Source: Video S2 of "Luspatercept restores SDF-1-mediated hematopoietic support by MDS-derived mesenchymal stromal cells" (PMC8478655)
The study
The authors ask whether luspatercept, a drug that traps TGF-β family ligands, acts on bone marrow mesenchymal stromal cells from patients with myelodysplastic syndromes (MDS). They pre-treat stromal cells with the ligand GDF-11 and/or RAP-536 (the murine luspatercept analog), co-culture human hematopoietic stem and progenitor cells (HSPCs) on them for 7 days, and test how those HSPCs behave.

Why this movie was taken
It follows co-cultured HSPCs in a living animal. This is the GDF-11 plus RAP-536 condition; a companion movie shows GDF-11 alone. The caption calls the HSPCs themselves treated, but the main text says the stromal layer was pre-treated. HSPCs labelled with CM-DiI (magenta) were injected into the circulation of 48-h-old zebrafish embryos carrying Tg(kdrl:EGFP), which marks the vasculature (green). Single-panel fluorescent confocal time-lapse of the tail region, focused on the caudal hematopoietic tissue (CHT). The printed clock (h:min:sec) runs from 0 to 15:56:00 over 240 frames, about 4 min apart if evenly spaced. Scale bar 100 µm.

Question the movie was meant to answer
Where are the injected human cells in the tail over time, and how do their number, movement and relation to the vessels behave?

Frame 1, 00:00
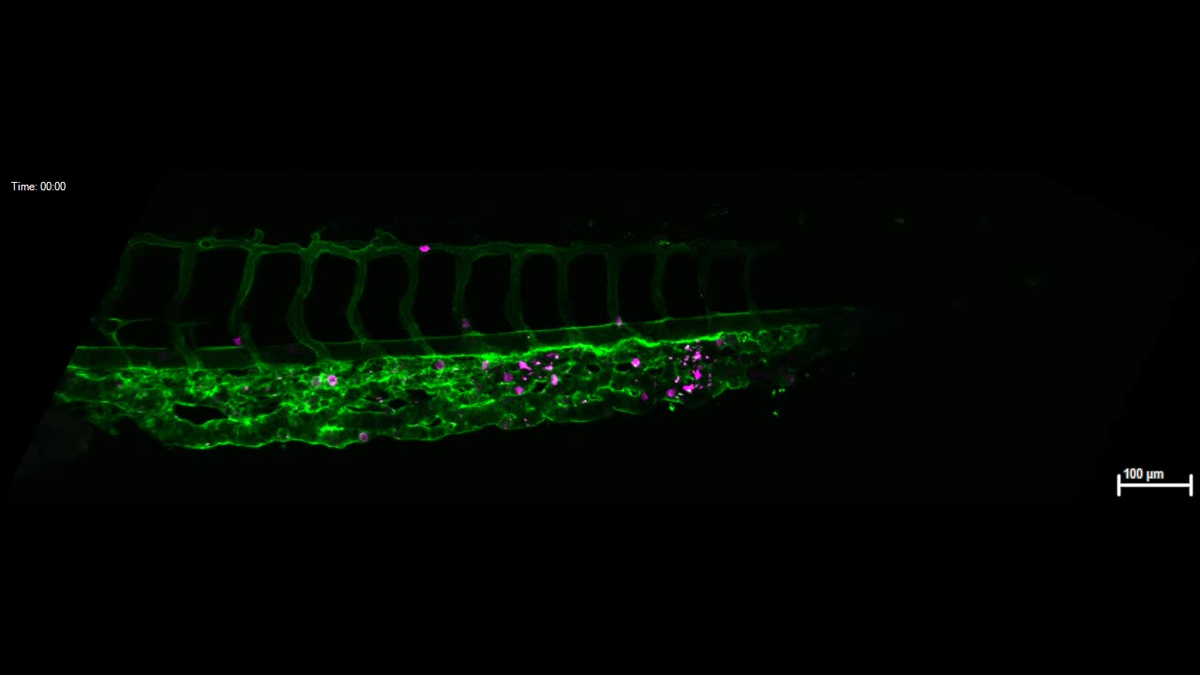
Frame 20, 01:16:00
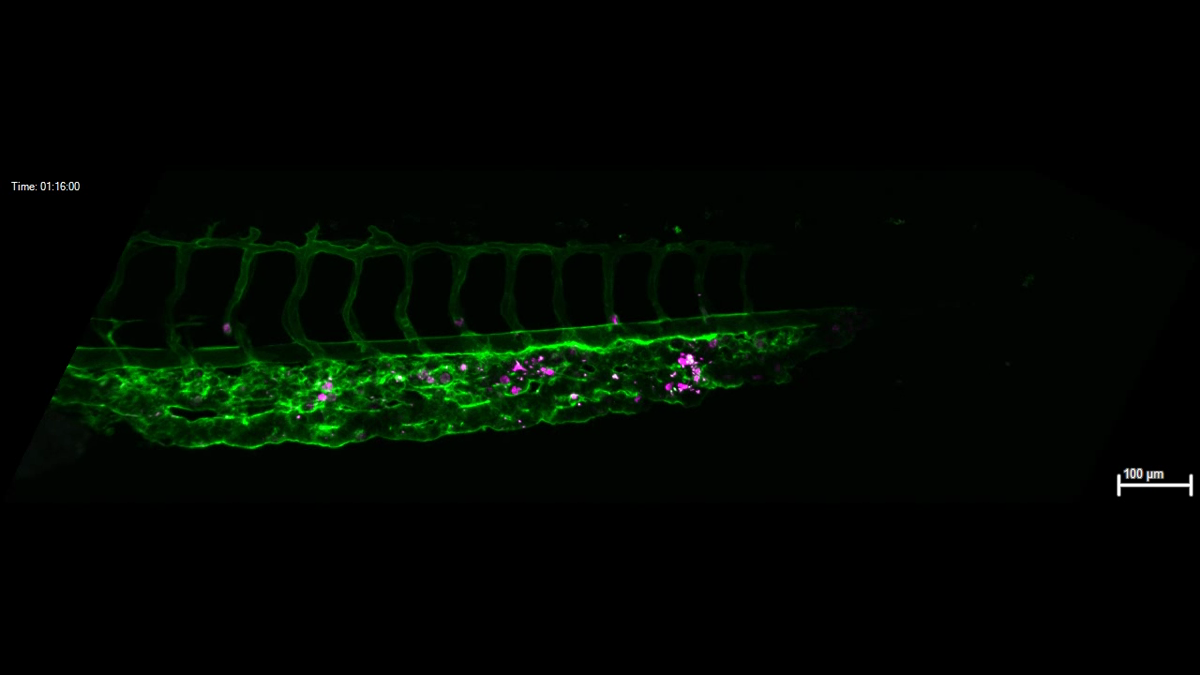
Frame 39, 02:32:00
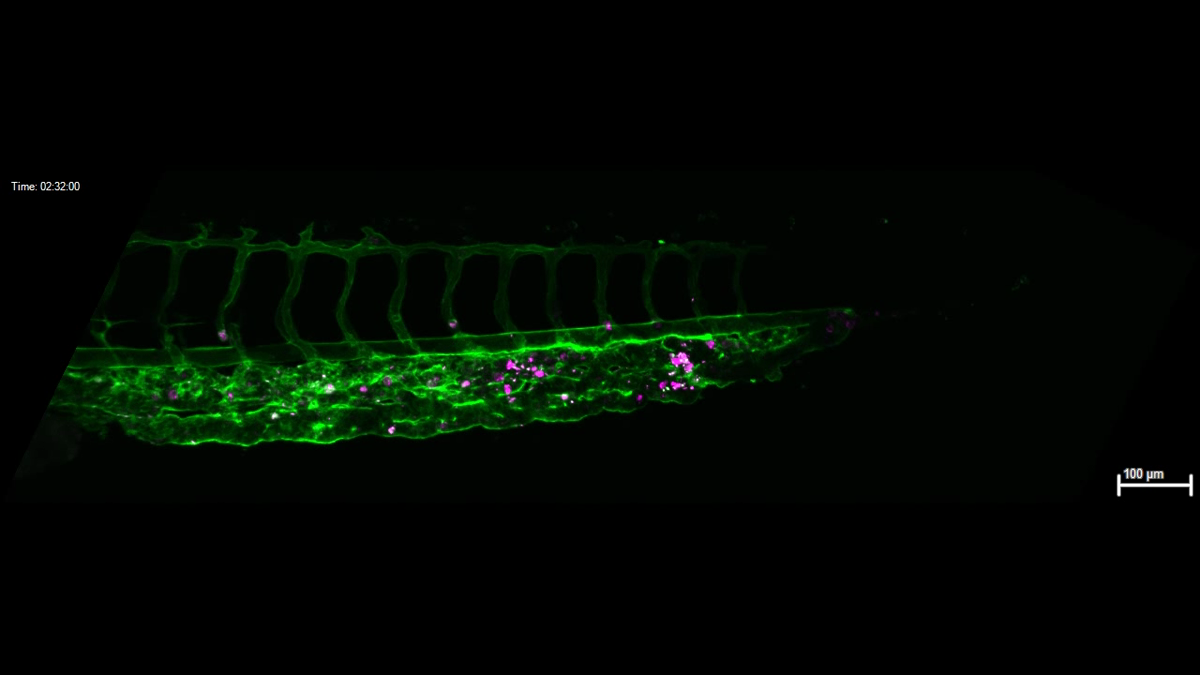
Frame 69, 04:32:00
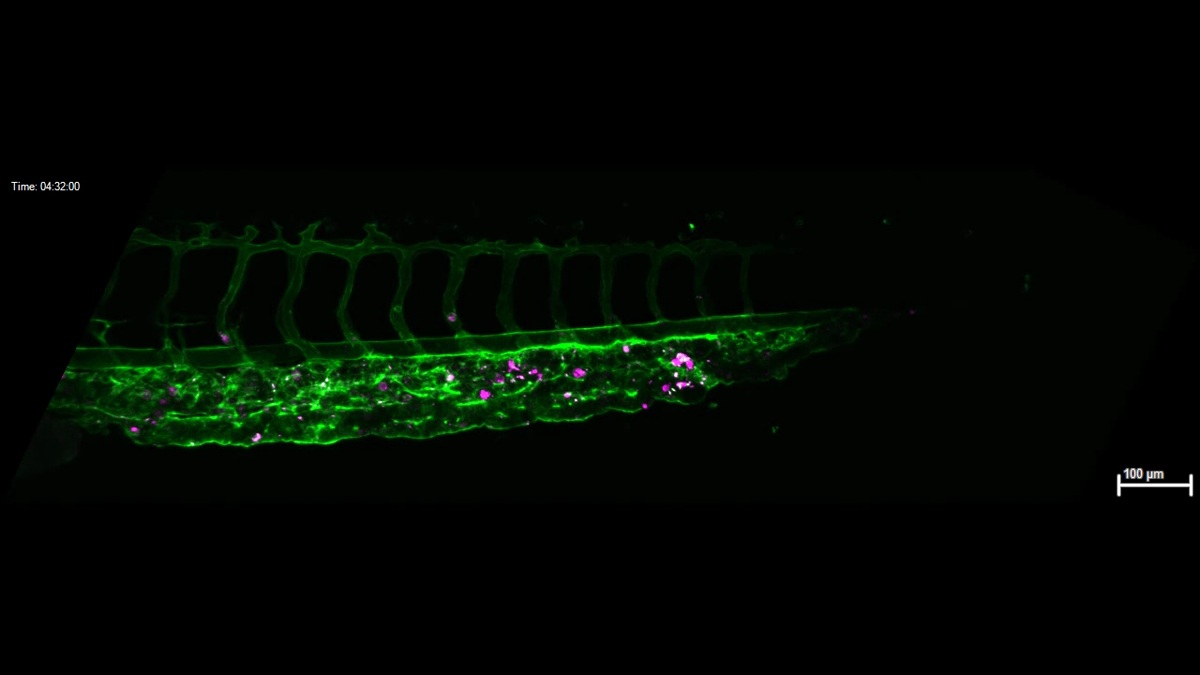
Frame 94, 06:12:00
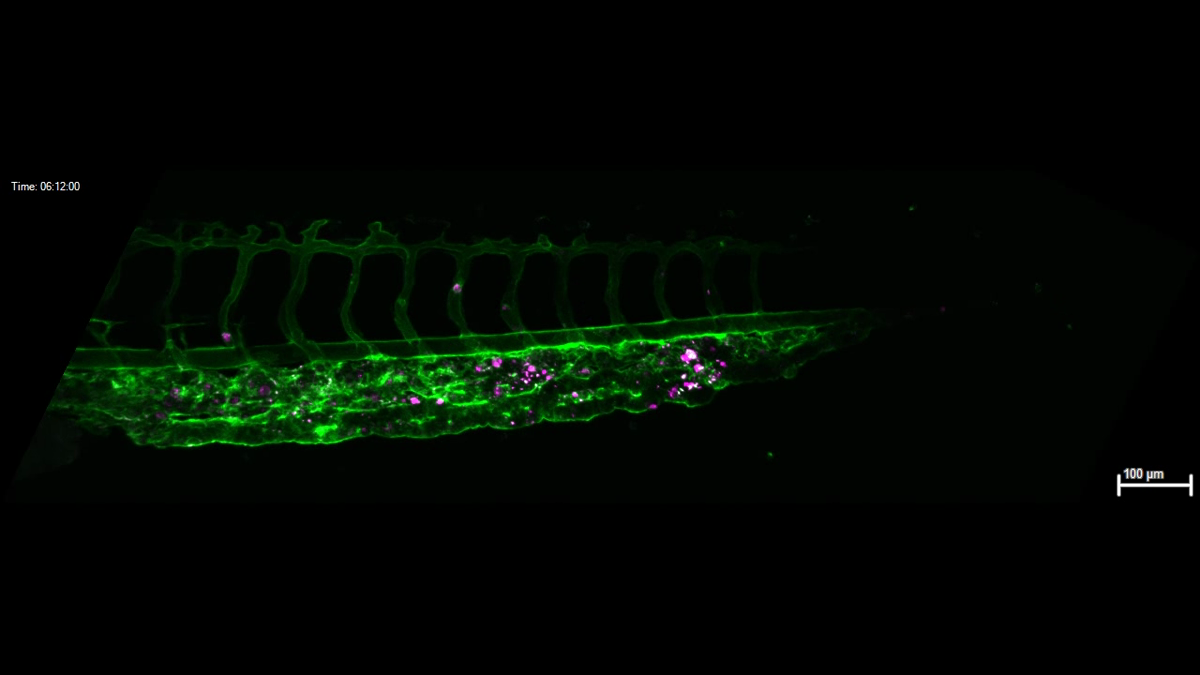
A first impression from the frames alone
CM-DiI changes character: dim, round, rim-labelled cells become rare while bright granular and irregular signal expands, so rising dye area may hide a loss of intact cells. Seen: until about 04:30 the close-ups contain several smooth, dim, round bodies about 10-15 µm across with a paler interior, as expected for intact cells with dye-labelled membranes. By 06:00-08:00 such bodies are rare there. Later frames hold many small specks, granular patches, ring-shaped bodies and compact very bright bodies. The notes report a threefold rise in area but only 18 to 28 cell-sized bodies. Inference: intact cells leave or die while their dye is redistributed to fragments, vesicles or phagocytes. The two trends could run in opposite directions, which matters for any retention score based on dye area. Late round bodies do still arrive, so loss is not complete.

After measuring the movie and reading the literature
Dim smooth cells fade out; dye specks build up
In one fish tail given dye-labelled human blood stem cells, large dim smooth cells became rare within about 5-8 hours while bright bodies and small dye specks built up, but the movie does not show whether the dim cells left, changed or were destroyed.

What cannot be tested comes first: the movie has no nuclear, death or phagocyte label and no depth, so the fate of the dim cells is not shown.

The description holds for this one fish. Early on, the caudal plexus holds smooth, faint bodies about 12-14 µm across beside specks and bright compact bodies. Dim bodies fall from 6.5 to 1.1 per frame, mostly by five to eight hours. Pasting real early cells into later frames shows recovery dropping only from 77% to 57%, so a roughly fourfold fall remains after correction. Bright bodies rise from about 13 to 28 and specks from about 75 to 215 after the same correction. Vessel brightness is nearly steady. 'Rim-labelled' is not established.

The claim that dye area misleads is only partly supported. By disc count, cell-sized bodies grow about 1.4-fold while dye area grows 2.7-fold. By a looser peak count, which also takes in clumps, bodies grow 2.6-fold and the gap vanishes. Signal that survives a cell-scale filter also grows 2.7-fold. A net loss of intact cells is not shown.

The claim that dim cells die and become specks is untested. I followed 19 dim bodies and checked what came after each track. Five vanished abruptly; two had merely moved; in the other twelve, signal was still there two to four frames later, so the tracker had stopped early. Later, 13 of 19 cores had fallen below half. Surrounding signal was lower in 14 of 19 and higher in five. At least one body turned compact and bright in place, and two faded gradually. The steady brightness in 18 of 19 tracks is partly built into the detector. This looks like mixed turnover; departure, rapid engulfment and conversion all remain possible.

Speck build-up repeats in the GDF-11 movie (18 to 59), but that movie has too few dim bodies to test their loss, and its counts are uncorrected.

The paper reports more cells reaching the tail and counts cells by hand in fixed fish at 48 h (Fig. 3B); it does not describe these classes or use dye area from this movie. Nearest is PMC11063059, where zebrafish macrophages engulf human CD34+ cells within hours; PMC10353338 shows that DiI overestimates xenografts. What remains new is the time course in one animal. A human nuclear reporter in a macrophage-labelled fish would settle the fate.

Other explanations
1. Host macrophages lyse or eat the dim cells and spread the dye (25%). For: shown for human CD34+ cells in zebrafish (PMC11063059); fast engulfment could explain 5 of 19 abrupt losses; specks rise. Against: patch signal fell in 14 of 19. No macrophage label.
2. Live cells become compact, bright or granular (15%). For: track 5, possibly 12; half-maximum diameter 9.9 -> 8.9 µm; bright bodies rise. Against: only 1-2 of 19 seen; summed red signal in the plexus rose 2.2x, which conversion alone does not readily give.
3. Detection loss from crowding, focus or display (10% as the main cause). Paste-in recovery fell only 77 -> 57% and vessel signal was steady; focus or depth of single cells is untested.
4. Endothelial uptake of dye as source of specks: cannot tell, and not a rival for the dim-cell loss. Green is higher at specks (130-135 vs 69-75) but already so in frames 1-40, and colour coding could mimic it.

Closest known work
Nearest: PMC11063059 (opened, passages): human CD34+ cells in zebrafish are engulfed by macrophages and mostly gone within hours; fragmentation was filmed in Jurkat cells. Differs: nuclear GFP and labelled macrophages; no co-culture.
PMC10353338 (opened, passages): DiI overestimates xenograft growth compared with GFP. Differs: breast tumour mass over days.
PMC7411039 (opened, passages): the CM-DiI/kdrl:EGFP method cited by the source; macrophages act on tumour cells.
PMC9665412 (abstract only): scavenger endothelium in the caudal vein clears particles.
Left as new: only the timing and counts of the dim, bright and speck classes in this one fish.

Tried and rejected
My first reading, that the 19 dim cells mostly vanish cleanly within a frame or two: rejected by a check (5 of 19). In-place fragmentation as the general fate: not favoured (patch signal lower in 14 of 19), not excluded (5 of 19 higher). Loose shape classifier: does not separate smooth cells from granular patches. Crowding as main cause: checks. Speck residence: 20-min persistence 0.53-0.63 with no clear trend. Growing green overlap of specks: flat in this movie. Green overlap of 6.5-16 µm bodies rises (fraction above 100: 0.44 -> 0.71), but clumps over vessels and colour coding make it unsafe.

